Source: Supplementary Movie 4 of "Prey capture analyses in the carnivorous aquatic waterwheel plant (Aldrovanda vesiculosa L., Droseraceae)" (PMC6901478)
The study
The authors film encounters between single snap-traps of an Australian ecotype of Aldrovanda vesiculosa and live water fleas (Daphnia longicephala, 3-6 days old, clonal), to describe how prey and trap move. The trap has two lobes joined by a midrib, infolded toothed rims, and inner trigger hairs that sense mechanical stimulation.

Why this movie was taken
It is one of 14 recorded prey capture attempts. One open trap, cut from the plant and fixed by its petiole in modelling clay, sits in a water-filled cuvette with several Daphnia; most traps in the series point downwards. Greyscale transmitted-looking view through a horizontal stereomicroscope, single panel, no stain or label. Daphnia has a compound eye, long second antennae used for swimming, and a tail spine. Recorded at 1,000 frames per second, played at 20; the file appears to repeat frames, and the time covered is not printed. Scale bar 1 mm.

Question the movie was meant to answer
How do the water flea and the trap move during their encounter, what part of the animal, if any, stimulates the trap, and what is the outcome?

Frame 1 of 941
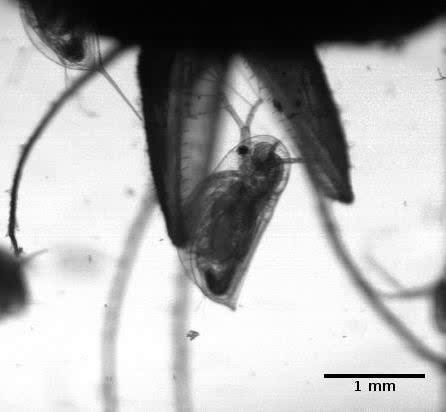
The system is a snap-trap of Aldrovanda, a modified leaf whose two lobes are joined along a midrib, together with a live Daphnia already swimming into its gape. In this species, bending a trigger hair on the inner lobe surface is known to set off action potentials [PMC4846995]. Cells along the midrib then lose water, the midrib bends, and stored elastic energy is released, so the lobes swing together within 0.02 to 0.1 s [PMC9330566]. The infolded toothed rims then help bar escape. The film asks whether the animal touches these hairs, with which body part, and whether it is caught.

The trap is open and unfired: its lobes hang apart around a clear gap, with their bases hidden in the dark mass above, probably the clay mount. Two short dark bristles stand on the inner face of the shorter lobe; they may be trigger hairs or attached debris. The Daphnia, roughly 1.7 mm long, has its eye and head between the lobes, while its rear carapace and short tail spine remain outside. One second antenna reaches deeper, its two branches and swimming setae spread toward the inner lobe walls; the other extends toward the opposite lobe. The antennae are therefore the likeliest parts to strike a hair first, although I cannot resolve any contact with one. At least three other Daphnia swim outside the trap.

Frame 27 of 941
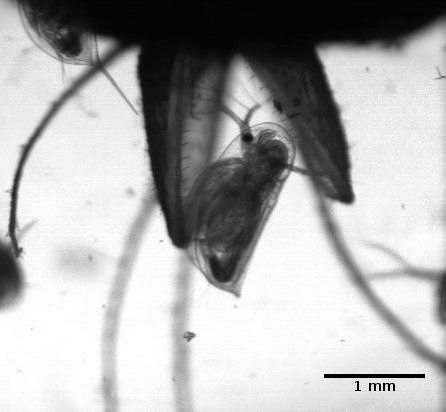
The Daphnia drives itself deeper into the trap with what looks like the start of a swimming stroke. After almost holding its position, it speeds up and its head and body advance together by about 0.13 mm. As this happens, the antenna beside the shorter lobe swings from roughly sideways to angled tailward. The branches of the deeper antenna hardly advance while the head moves up toward them, as expected if they push against the water. They could also be bracing against a lobe wall, but I cannot tell. Antennal muscles at the head probably power this rowing, the usual propulsion in Daphnia.

The lobe tips and gap do not change, so the trap remains unfired. Any trigger-hair bending so far has either not occurred, not reached threshold, or not yet led to visible movement. The head now lies against or overlaps the shorter lobe's inner margin in projection, so the head joins the antennae as a possible stimulus, although contact remains unproven.

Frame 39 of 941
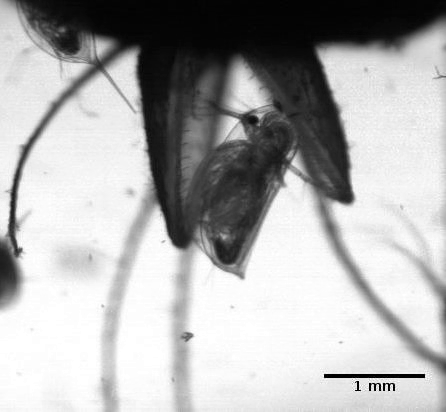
The Daphnia is now in the power phase of its swimming stroke, which carries it further into the trap. Its eye and tail spine both advance by about 0.18 mm, in fewer frames than the previous 0.13 mm took, so the whole body is being driven forward. The antenna beside the shorter lobe keeps sweeping tailward. Of the deeper antenna's two branches, one swings sideways toward the longer lobe, while the other shortens in view and is lost behind the eye, so it probably turns toward or away from us. This fits antennal rowing and makes bracing against a single wall less necessary as an explanation, though it does not exclude it.

The stroke brings one branch over the inner face of the longer lobe in projection, and the front of the head reaches the upper of the shorter lobe's two dark bristles. If that bristle is a trigger hair, the head could bend it, but depth hides any contact and it keeps its tilt so far. The lobe tips and gap are unchanged, so the motor tissue shows no response yet. With so little time elapsed, a hair could already have been bent without closure having begun.

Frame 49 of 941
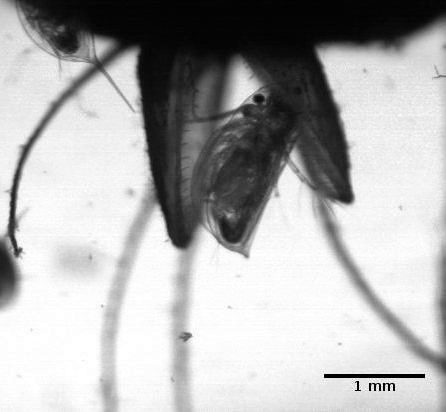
The Daphnia's power stroke continues, and it is still rowing itself into an unfired trap. Its eye and tail spine both advance by about 0.21 mm, slightly faster per frame than before, so the body is being driven as a unit rather than bending or being squeezed. The antenna reaching toward the longer lobe swings from slightly ahead of sideways to slightly tailward, and its outer part now crosses the lower end of a thin, hooked filament hanging along that lobe's inner face. The filament was already there before the antenna reached it and keeps its shape, so it is a separate structure, perhaps a trigger hair. The opposite antenna angles further tailward, its setae spread beside the shorter lobe.

The head now overlaps the shorter lobe more deeply and covers both of its dark bristles in projection, so head and antenna both lie over places where trigger hairs may stand. Bending of those bristles could not be seen beneath the head, and the lobe tips and gap hold still, so no motor response is visible. The body advances without slowing, which argues against a firm obstruction, but slender hairs could yield without checking it.

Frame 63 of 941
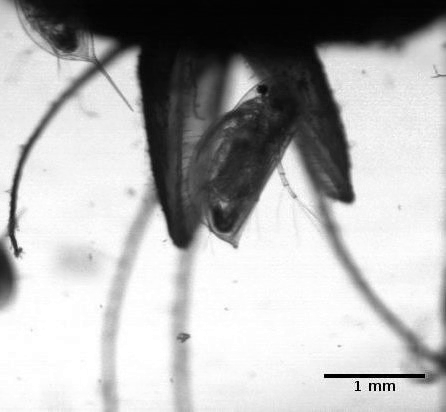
The Daphnia finishes its power stroke and nearly stalls inside the still unfired trap. Its eye advances only about 0.10 mm, almost all of it early in the interval, while the tail spine keeps drifting toward the longer lobe, so the body pivots slightly around the head. Drag probably stops so small an animal quickly once thrust ends, but the head overlapping the shorter lobe may also be braking against it; depth hides which.

The antenna near the longer lobe sweeps tailward past its inner face and is lost against the carapace. The opposite antenna trails beside the body with its setae streaming back. The hooked filament by the longer lobe stays in place after the antenna has passed, with small knobs along its length. It may be a trap hair, though an attached algal thread would look similar.

That sweep could have touched trigger hairs, but no deflection is clear, and the unmoved lobe tips show no motor response yet.

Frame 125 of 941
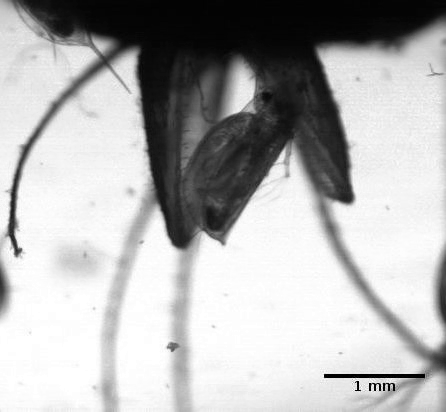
The Daphnia resets for another stroke while the trap stays open. The antenna that vanished against the carapace re-emerges beside the head, bends in an elbow, then unfolds forward toward the trap's midrib, as in a recovery stroke. As it lifts, the eye slips back about 0.1 mm and regains only a little, probably recoil from drag on the antenna. The tail swings toward the longer lobe and the carapace outline broadens, so the body pivots and probably rolls. In projection, the animal now spans the gap with its head over the shorter lobe and its rear carapace at the longer lobe's margin, though physical wedging is unproven.

The filament by the longer lobe does move: its hooked free end is drawn about 0.1 mm toward the dorsal carapace, beginning before the antenna's outer branches cross it, and it stays there after they have gone. Its upper part holds its place, so it is probably anchored out of view near the midrib and bent by water dragged along with the animal, or by the carapace itself. If it is a trigger hair, this slow bending has missed threshold or not yet produced movement, because the lobes do not stir.

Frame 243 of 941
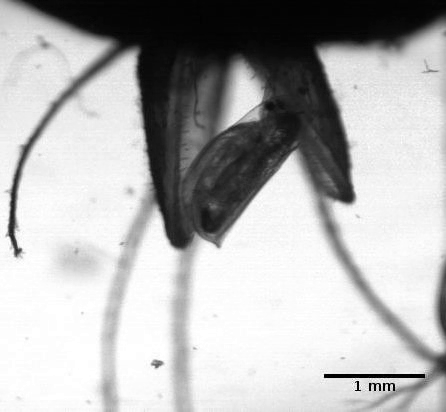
The Daphnia completes its recovery and then pauses instead of making another power stroke. The antenna beside the shorter lobe lifts headward early in the interval, then disappears against the head and lobe. With no visible thrust, the eye drops back about 0.1 mm and the rear carapace eases toward the longer lobe. This fits passive sinking with a slight turn. Free particles also drift downward, so slow water movement may contribute.

The filament by the longer lobe recovers: its free end lay near the dorsal carapace and now draws back about 0.1 mm toward the lobe. A flexible trap hair, perhaps a trigger hair, could be recoiling after the animal bent it, although depth hides any contact and water flow could also shift it. As the head slips back, the shorter lobe's upper dark bristle shows again beside the eye, in its original place and tilt, so the head has not permanently displaced it.

The lobes remain open. If either structure is a trigger hair, its deflection has not produced visible closure, perhaps because it was too weak or slow to excite the motor tissue.

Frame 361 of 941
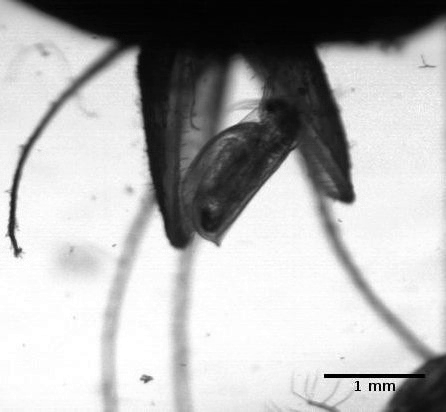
The Daphnia has stopped sinking and now rests almost motionless across the trap's mouth, probably held by the lobes. Its eye and tail spine keep their places while nearby free particles drift, some of them down by about 0.15 mm. An idle Daphnia normally sinks, so its head on the shorter lobe and its rear carapace at the longer lobe's margin probably carry it, which makes wedging more likely. Gentle thrust could also hold it up. The pattern inside the steady carapace shifts, perhaps the thoracic limbs beating to filter and breathe.

Late in the interval a pale fan, probably antennal setae, unfurls from the head into the gap, yet the body does not shift. The filament's free end settles slightly nearer the longer lobe, which could be further slow recoil or water flow.

The lobes stay open, so sustained body contact, if real, has not fired the trap. Outside, another Daphnia sweeps its antenna and swims into view without touching the lobes.

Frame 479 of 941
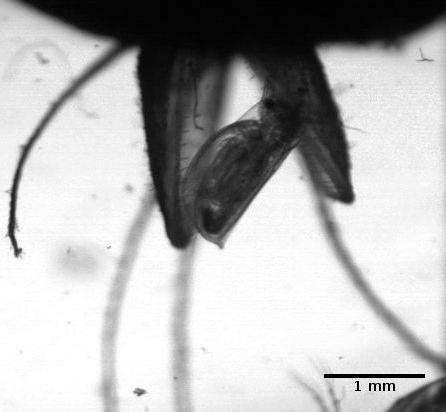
The Daphnia remains lodged across the trap's mouth but begins moving its antennae again. Its tail spine settles only about 0.04 mm, while the other Daphnia below sinks roughly 0.2 mm before its antenna lifts for recovery. That contrast supports the lobes bearing the resting animal's weight, though quiet thrust remains possible. The pattern inside the carapace now proves rhythmic, brightening and darkening about once every hundred frames, as expected of beating thoracic limbs.

The pale setal fan reaches into the gap for most of the interval, then withdraws against the head late on, as the eye shifts slightly toward the gap. Fine setae, probably antennal, then protrude beyond the shorter lobe's outer edge. As they cannot pass through the lobe, that antenna probably lies in front of or behind it, so my earlier suggestion that it brushed the inner face is weaker.

The filament's free end drifts about 0.04 mm back toward the gap, so its earlier shift need not be recoil. The unmoved lobes show no motor response.

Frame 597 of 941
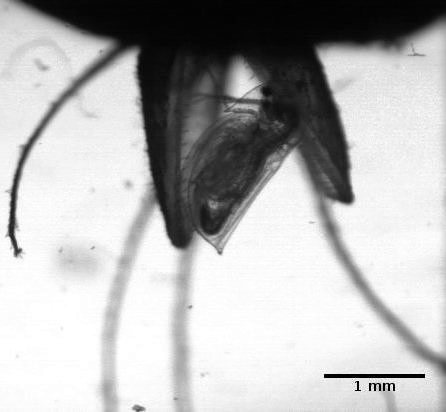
The Daphnia resumes strong antennal strokes but stays lodged, and the trap remains unfired. One antenna sweeps tailward, its setae first trailing beyond the shorter lobe's outer edge and then the branches emerging below the head. The eye rises about 0.13 mm toward the midrib, mostly during this sweep, but the tail spine shifts slightly the other way. The body therefore probably rolls or pitches in place instead of advancing, which supports its being held by the lobes.

An antenna then reaches from the head toward the midrib and swings across the gap to overlie the longer lobe's inner face. The filament's free end is drawn about 0.1 mm toward the carapace before the antenna crosses it. As the antenna passes, the hanging part is carried further out into the gap, about 0.2 mm from where it hung, while its upper end stays near the longer lobe's base. This is the largest hair-like deflection so far, and flow or contact with the antenna or carapace could cause it. If the filament is a trigger hair, this is a plausible stimulus; an attached algal thread would behave alike. The lobe tips hold still, so no motor response follows yet.

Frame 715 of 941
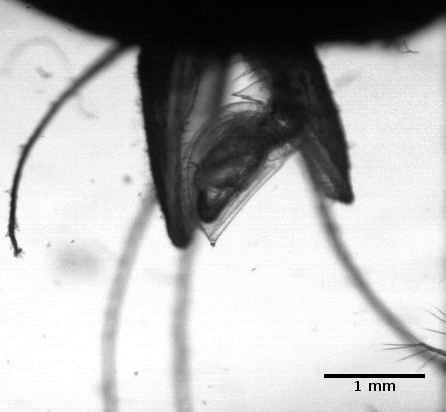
The Daphnia works itself slightly further into the trap, which still does not fire. Its antenna first reaches almost steadily across the gap, holding or trailing the filament out with it, then dips and reappears bowed, with its branches curving tailward over the longer lobe's inner face. As the antenna dips, the filament swings back about 0.25 mm and comes to lie along the longer lobe. It returns while its upper end stays put, so it is flexible and attached to the trap. If it is a trigger hair, it has been bent and released without visible closure, which would mean a stimulus below threshold; it may equally be an attached thread.

As the bowed antenna sweeps, the tail spine jumps about 0.1 mm toward the longer lobe and the midrib. The pointed edge of the head, probably the rostrum, also ends nearer the midrib, and the eye disappears into the shorter lobe's silhouette. The antennal thrust therefore probably shifts and turns the body, so it is supported by the lobes but not firmly wedged. The antenna then leaves the gap, while fine setae fan out near the midrib, probably from an antenna lifted for recovery.

The lobe tips stay fixed. Another antenna, from a Daphnia outside, enters view without reaching the lobes.

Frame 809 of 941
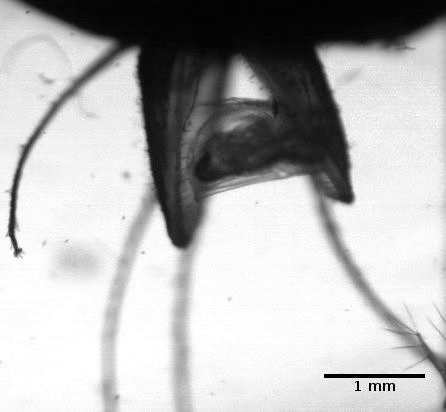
The Daphnia's renewed strokes swing its rear further into the trap, but the trap still does not fire. The tail spine first moves about 0.1 mm inward, then nearly holds its place while an antenna reaches across the gap and sweeps tailward, its faint setae fanning over the longer lobe's inner face. The antenna recovers, and a much faster turn follows late on. The spine jumps almost 0.4 mm toward the midrib while the head end drops toward the shorter lobe's tip, leaving the body nearly crosswise. An antenna again lies across the gap, so its thrust probably pivots the body against the lobes. This again argues against firm wedging, although the lobes may still support it.

The dropping head uncovers the shorter lobe's two dark bristles. They are where they stood before the animal arrived, so they belong to the trap or are stuck to it, but the upper one now stands upright instead of oblique. Head or antenna has probably pushed it over, and the antenna's base crosses it at the end. The sweep and turn also bring antenna and carapace over the longer lobe's inner face. All are plausible stimuli, but the lobe tips stay fixed, so the animal, not closure, drives the rotation. The latest stroke is so recent that any response to it might not yet show.

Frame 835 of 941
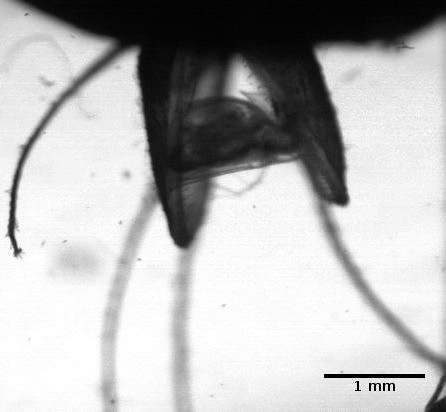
The trap has very probably begun to fire. Right at the end of the interval, the shorter lobe's tip moves inward by about 0.07 mm and the longer lobe's by about 0.02 mm, after both had held still. The struggling animal would tend to push the lobes apart, so this inward swing fits midrib bending as motor cells lose turgor, with elastic stress released too. Those steps are known from other work and not visible here.

Just beforehand, the Daphnia makes another stroke. Its antennal setae fan near the midrib and are lost against the body, and antennal branches then appear to emerge below it. Its body slides, fastest just before closure, about 0.25 mm toward the longer lobe. The carapace overruns that lobe's inner face and the free end of the filament lying there, as the head end pulls away from the shorter lobe. The shorter lobe's upper bristle keeps its upright tilt until that lobe moves, and the head end passes over the lower one just as motion begins. Carapace or antenna on the longer lobe therefore looks the likelier trigger, either now or in the preceding turn, but no contact resolves. No other Daphnia reaches the trap, so an outside trigger is unlikely.

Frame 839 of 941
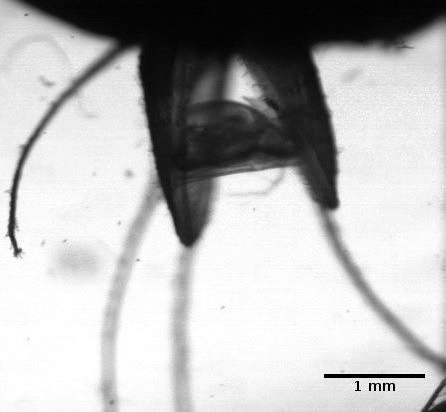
The trap has fired: both lobes now swing inward together, which confirms the closure that I called very probable. The shorter lobe's tip moves in by about 0.12 mm and the longer lobe's by about 0.05 mm, narrowing the gap at the tips by roughly a tenth. Each lobe moves least near its hidden base and most at its tip, as expected if the lobes are carried round by bending at the midrib rather than curling themselves. The difference between lobes may reflect the angle of view or uneven movement of the mounted leaf.

The Daphnia still lies crosswise and does not stop the swing. Its carapace shifts only about 0.04 mm toward the mouth, perhaps pushed by the lobes or the displaced water, while the shorter lobe closes over its head end. The antennal branches below it sweep about 0.2 mm toward that lobe, so it is probably still stroking, though flow could help. The part that triggered the trap remains unresolved.

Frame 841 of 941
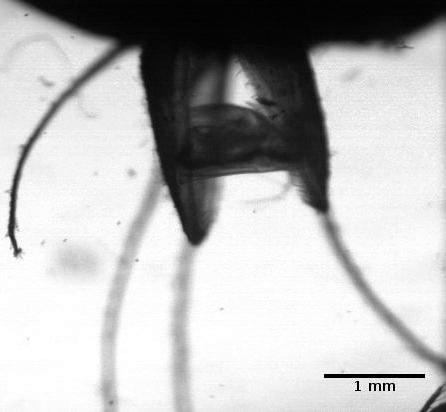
The trap's closure speeds up, as expected if elastic stress is being released through midrib bending. In this short interval the shorter lobe's tip swings in by another 0.08 mm and the longer lobe's by about 0.07 mm, narrowing the gap at the tips by about a tenth, as much as in the previous interval of twice the length. The longer lobe now takes a larger share of the motion, which weakens viewing angle alone as the reason for their earlier difference.

The shorter lobe turns its rim further into view, and a fringe of fine teeth shows along its inward edge, the side that will help bar the mouth. The Daphnia's body tilts rather than resisting: its end at the shorter lobe drops about 0.08 mm toward the mouth while the other barely moves, so that lobe or displaced water probably pushes it. Its antennal branches drift about 0.12 mm toward the shorter lobe and still hang outside the body, possibly dragged rather than rowing. Both lobes now overlap more of the animal, but it is not yet enclosed.

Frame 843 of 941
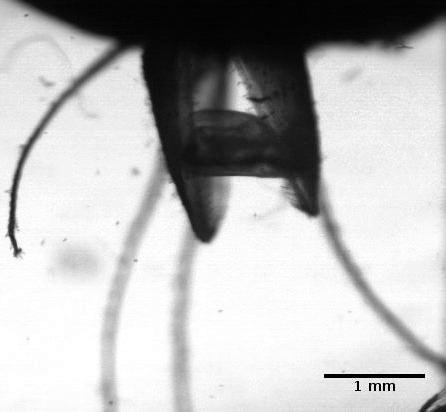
The trap keeps accelerating, and its two lobes now swing inward about equally. Each tip moves roughly 0.10 mm, narrowing the gap between them by about 15%, slightly more than in the previous interval of equal length. The early lead of the shorter lobe was therefore probably an uneven start or a slight turn of the whole trap, rather than mainly viewing angle. The outer walls move much less near the hidden bases, still as expected of rotation about a bending midrib.

The Daphnia offers no visible resistance. Its end at the shorter lobe drops another 0.06 mm or so toward the mouth while the other end barely shifts, leveling its lower edge. Its upper edge also sinks, so its outline thins slightly, more likely from rolling than crushing. The antennal branches below it move mouthward and fade toward the shorter lobe, whose teeth now stand over that side of the exit. Dragging by displaced water or a further stroke could explain this. The mouth remains wide open, so capture is not yet assured.

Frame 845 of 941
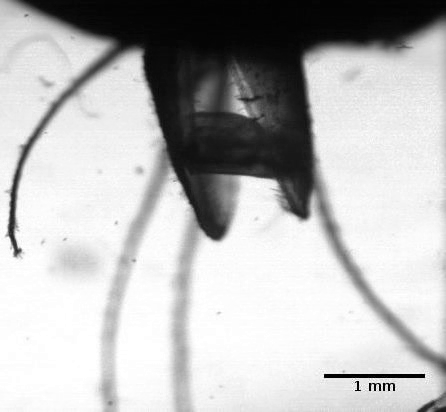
The trap keeps closing at about the pace of the last interval, so its early acceleration is levelling off. Each lobe tip swings inward another 0.10 mm or so. The gap between them shrinks by about a fifth, but mainly because it was already narrower. Probably the release of stored elastic stress is now balanced by drag from water that must leave the narrowing trap. The outer walls still move least near the bases, as rotation about a bending midrib predicts.

The lobes' rims advance with them, the shorter lobe's teeth reaching further across the mouth. The Daphnia lies crosswise without slowing either lobe, and its outline thins and darkens, more likely from rolling and greater overlap with lobe tissue than from crushing. The shorter lobe's two dark bristles travel inward with it, which confirms that they are attached to that lobe, and the lower one now meets the carapace edge in projection. The upper one has turned from upright to crosswise as the lobe rotated. They may be trigger hairs, but contact this late cannot identify the original stimulus. The mouth is still open.

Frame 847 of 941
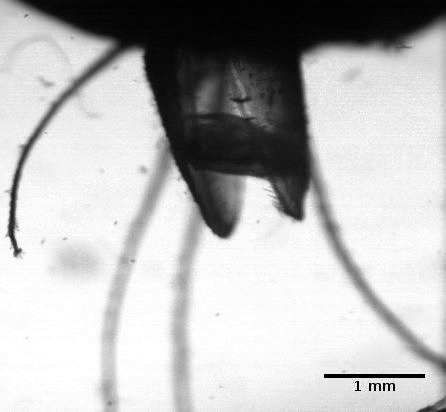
The trap continues to close, but its swing has started to slow. The longer lobe's tip moves in by about 0.07 mm and the shorter lobe's by about 0.06 mm, so the gap between them narrows by about a sixth. Stored elastic stress is probably running down while drag from water squeezed out of the trap persists. The Daphnia, now spanning both lobes in projection, could add resistance, but the visible motion cannot separate these causes.

The animal seems to be shifted and tilted as the space narrows: its end at the longer lobe extends slightly further over that lobe, and the lower edge there rises about 0.05 mm. A push from the shorter lobe could do this, as could displaced water or rolling. That lobe's bristles travel inward with it, and the lower one now lies flatter along the carapace edge, perhaps bent by contact. Its teeth project further across the exit, but they do not yet meet the opposite lobe, so the mouth is not sealed.

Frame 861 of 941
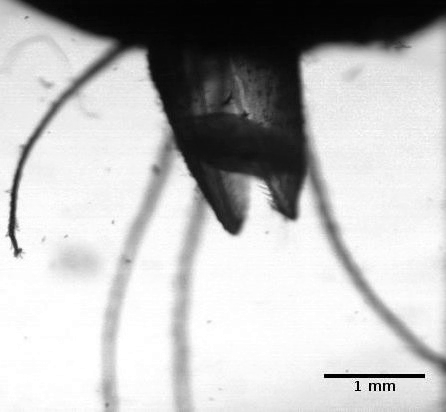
The trap's fast swing comes to an almost complete halt before its mouth is shut. Early in the interval the longer lobe's tip moves in by about 0.10 mm and the shorter lobe's by about 0.06 mm. The shorter lobe stops first and slips back by 0.02 to 0.03 mm while the longer one still creeps the same way, so the whole trap may be swaying slightly; the tips end about 0.6 mm apart. Released elastic stress has probably come into balance with resistance. The Daphnia now spans both lobes in projection and barely shifts or struggles, so it may be propping them apart, but the snap could also have run out of drive by itself. No compression of its carapace is clear.

The shorter lobe's upper bristle swings from crosswise through nearly end-on to oblique the other way, and its centre shifts about 0.13 mm toward the longer lobe, further than the lobe travels. It was on this lobe before the animal arrived, so it is not part of an antenna. A hinged or flexible hair whipping round as the lobe stops would move like this, although attached debris remains possible. The animal looks confined, but an exit remains between the rims.

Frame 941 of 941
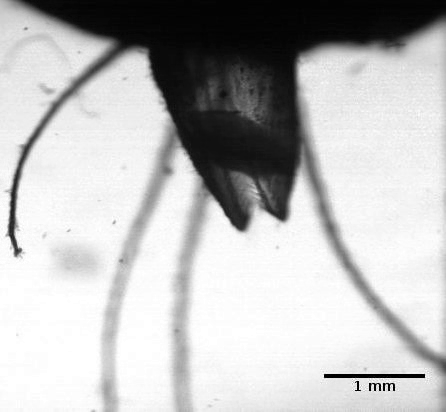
The trap passes from its snap into a much slower closing, and the Daphnia is held inside when the film ends. The tips creep together from about 0.6 to 0.4 mm, so the near halt was a sharp slowing rather than an end. The creep eases further late on. Residual elastic stress or continuing midrib bending probably drives it against water drag and the animal's body; in this species the snap is known to be followed by a separate narrowing of the trap before digestion [PMC7671111].

The shorter lobe's teeth now reach the opposite rim in projection, barring much of the mouth although the rims are not sealed. The Daphnia lies still across both lobes, with no antennal stroke visible, probably because it is confined. It may still prop the lobes, but their continued approach argues against a rigid block. The shorter lobe's upper bristle turns until it looks like a dot, probably end-on, as expected of something that still pivots on its base; trigger hair or debris stays open.

The outcome is thus retention, very probably capture. Antenna or carapace remains the likeliest trigger, without resolved hair contact.

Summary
Aldrovanda's snap-trap is a two-lobed leaf. In this species, bending a trigger hair is known to excite the trap; turgor loss along the midrib and released elastic stress then bend the midrib and swing the lobes together [PMC9330566]. The film prints no clock, so times are frame numbers. If no frames were repeated or dropped, all 941 span just under a second.

The Daphnia rowed itself into the open trap with one antennal power stroke (frames 1–63). It then lodged across the mouth, probably supported by both lobes, while free particles and another Daphnia sank (to about 479) and its limbs beat about once per hundred frames. Renewed strokes rolled it and, by 809, turned it crosswise without closure. Along the way a flexible, hair-like filament by the longer lobe was bent about 0.2 mm into the gap and sprang back (about 565–667), also without closure.

The lobes began moving at about 830 and swung together, fastest around 841–845. The tip gap fell from about 1.7 mm to 0.6 mm by 853–861, most of it within roughly 25 ms if frames are complete, which agrees with the 20–50 ms known for this species [PMC7671111]. The lobes then crept to about 0.4 mm by 941, holding the animal inside.

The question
The movie answers partly. Movement and outcome are clear. The Daphnia swims in by antennal strokes (1–63), rests across the mouth (125–479), strokes again while still lodged (479–597), turns under its own thrust (597–835), and is enclosed by a fast swing followed by slow creep (830–941). It is retained when the film ends, with teeth across much of the exit. I call this very probable capture, because the rims are not sealed.

The stimulating body part is not resolved. A fast turn, an antennal stroke and a slide of the carapace onto the longer lobe immediately precede closure (797–831), so antenna or carapace is likeliest. Three structures could be trigger hairs: the filament by the longer lobe and two short dark bristles on the shorter lobe, present before the animal reached them. The filament was visibly bent much earlier, and the upper bristle changed its tilt while the head covered it, but neither is seen to bend in the frames just before closure. The carapace then covers the filament's end, and depth hides contact.

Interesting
First, the trap tolerated a lodged, stroking animal for most of the film (125–829), even while the filament was bent and released and the head lay over the bristles. Either these structures are not trigger hairs, or they were bent below threshold or too slowly. The delay is certain, its cause is not. Two-angle filming with electrical recording from the trap, plus calibrated deflection of single hairs, would separate these.

Second, closure slowed sharply at a gap of about 0.6 mm, then crept (853–941). The prey may prop the lobes, or the elastic drive may run down by itself. The two phases are clear, the cause uncertain. Comparing closure curves of empty traps with traps holding rigid or soft dummies would test it.

Third, the shorter lobe moved first and further (831–839), before the lobes evened out (843), although the body had just slid onto the longer lobe. Midrib bending may start unevenly, or the mounted leaf may rotate. My confidence is low. Stimulating hairs on a known lobe while tracking the midrib and both lobes in three dimensions would test it.

